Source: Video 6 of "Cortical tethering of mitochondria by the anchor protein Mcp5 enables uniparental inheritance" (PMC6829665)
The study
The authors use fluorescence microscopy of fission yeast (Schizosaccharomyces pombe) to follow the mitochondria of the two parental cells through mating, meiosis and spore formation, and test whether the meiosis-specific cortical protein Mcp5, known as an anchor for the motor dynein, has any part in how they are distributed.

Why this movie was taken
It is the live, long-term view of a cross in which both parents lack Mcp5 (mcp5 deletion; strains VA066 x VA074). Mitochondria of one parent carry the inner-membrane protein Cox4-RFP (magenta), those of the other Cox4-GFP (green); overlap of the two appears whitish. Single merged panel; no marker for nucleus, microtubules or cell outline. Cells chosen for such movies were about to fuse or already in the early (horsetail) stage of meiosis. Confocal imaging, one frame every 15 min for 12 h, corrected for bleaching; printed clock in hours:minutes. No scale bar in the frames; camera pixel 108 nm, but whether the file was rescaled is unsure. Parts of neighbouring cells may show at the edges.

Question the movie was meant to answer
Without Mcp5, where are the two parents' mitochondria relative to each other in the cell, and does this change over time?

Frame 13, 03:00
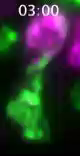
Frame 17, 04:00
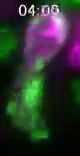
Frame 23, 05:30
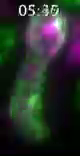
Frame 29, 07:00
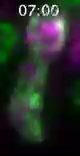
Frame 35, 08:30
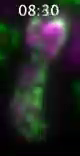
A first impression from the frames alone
Mixing is strongest at the far end of the recipient half, not at the junction. Seen: at 03:00 a GFP strand crosses the junction and continues as a mixed crescent along one flank. By 04:00 to 04:45 the brightest overlap is a cap at the far tip, and it stays there to 12:00. Simple spreading from the neck should give most overlap near the neck. Inference: GFP-marked mitochondria may run along a cortical or microtubule route and collect at the pole. Alternatively, pole-located RFP mitochondria may fuse or import new Cox4-GFP more readily. Collection at a pole without Mcp5 would suggest a second, Mcp5-independent place of capture. Caveats: the cap lies just under the printed clock, and RFP is also bright there, but the flank crescent is clear of the text.

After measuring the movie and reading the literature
Donor mitochondrial label collects at partner cell's far end
In one mating pair of fission yeast lacking the anchor Mcp5 (1 cell), green mitochondrial label from one parent became brightest at the far tip of its partner, but relative to the partner's own red label its share was no higher there than beside the junction, so the movie does not show a special capture site.

The tests that would show a capture site came out against it or cannot be run here. The green-to-red ratio does not rise towards the tip, red label does not collect at the opposite pole, and raw volumes, photoconversion and cytoskeleton markers are absent. Everything below about the cap rests on 1 live cell.

When two fission yeast cells mate, their mitochondria normally stay at opposite ends, held by Mcp5. Here neither parent has Mcp5, and the labels mix. The first reader saw the overlap brightest at the far tip of the red parent and suggested a second place of capture.

The cap itself is real. It is in the green channel alone, below the clock, and is not simple leakage of red: the tip was intensely red while green was still low. Green rises there from 76 at frame 12 to 185 at frame 19, while red changes only from 232 to 215. Green gain increases with distance from the neck in 5 of 5 windows (r 0.76-0.81), and the brightest green stays at the tip to the end.

'Strongest mixing' depends on the measure. In 6 of 6 key frames, without clipped pixels, the ratio is U-shaped: 0.88-1.22 beside the neck, 0.44-0.67 in the middle, 0.91-1.05 at the tip. The tip also held the most red before mixing, and green gain partly follows it (r 0.51-0.63). My inference is that incoming label joined a mitochondrial mass already at that pole. The fit is imperfect: the outer rim carries more green than the core, and a partial correlation of 0.27-0.50 with distance survives correction for red and clipping. Projection, bleach correction and compression may contribute; the file changes abruptly every six frames, so no route or speed can be read.

Repeats are weak, 1 of 3 informative movies. Video 8 gains a late far-pole spot among other patches; Video 5 shows both labels together everywhere; Video 3 has no cap. Fig S3C and the Fig 6B zygote, with Mcp5 from one parent, show no polar collection.

The source paper plots this same cell: the Fig 3E green kymograph has the persistent polar band, where red is also brightest. The text reports only complete mixing, and Fig 1C shows that mitochondria in Mcp5-containing zygotes prefer the poles. What is left as new is a ratio profile in one cell. I judge the cap real but largely ordinary and already plotted; Mcp5-independent capture stays at below one in ten.

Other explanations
(1) Projection, display and compression produce most of the non-proportional part (about 20%): time-lapse figures are maximum projections, 60x/0.7 NA, histogram-matched bleach correction; steps every 6 frames. Against: polar GFP band is in the authors' own kymograph; removing clipped pixels changes little.
(2) Mcp5-independent capture or directed transport (about 10%): for, cap lasts about 7.5 h, flank crescent, Video 8's late spot, surviving partial correlation. Against: no reciprocal collection, RFP gain in the donor half is largest near neck and centre (+24 to +30) and least near the far tip (+12 to +15); Fig S3C fills without a polar GFP band and the Fig 6B zygote shows GFP mitochondria scattered along the whole cell, though both have Mcp5 from the other parent.
(3) Preferential import of new Cox4-GFP into tip mitochondria (about 5%): not testable without blocking synthesis.
(4) Plain bleed-through: rejected.

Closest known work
Nearest, opened: PMC6829665 (source). Same: this cell, its polar GFP band plotted in Fig 3E; pole preference of meiotic mitochondria. Different: does not comment on where in the recipient the donor label collects. Left as new: only the U-shaped GFP/RFP ratio, measured in 1 cell. PMC8129777 (opened, passages on tethering): natural-isolate crosses with mixed mtDNA and biased segregation; no spatial map of donor label. PMC10112971 (abstract only): microtubule attachment and mitochondrial partitioning in dividing cells, not zygotes. Kraft and Lackner 2019: known only through the source's discussion; my search did not return it. Searches showed no paper on far-pole collection of donor mitochondria; they cover titles and abstracts of open papers only.

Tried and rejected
Clock overlay as cause. Plain bleed-through. Ordering of flank before tip: both rise over frames 13-19 across apparent key-frame steps, unresolved. Reciprocal RFP cap in the donor half: not found. Ratio rising with distance: not found. Clipping as the cause of the U shape: rejected. Could not be run: GFP per mitochondrial volume in raw z-stacks, photoconversion with synthesis blocked, cytoskeleton imaging. Video 8 row brightness is a colour-map proxy, used qualitatively only.

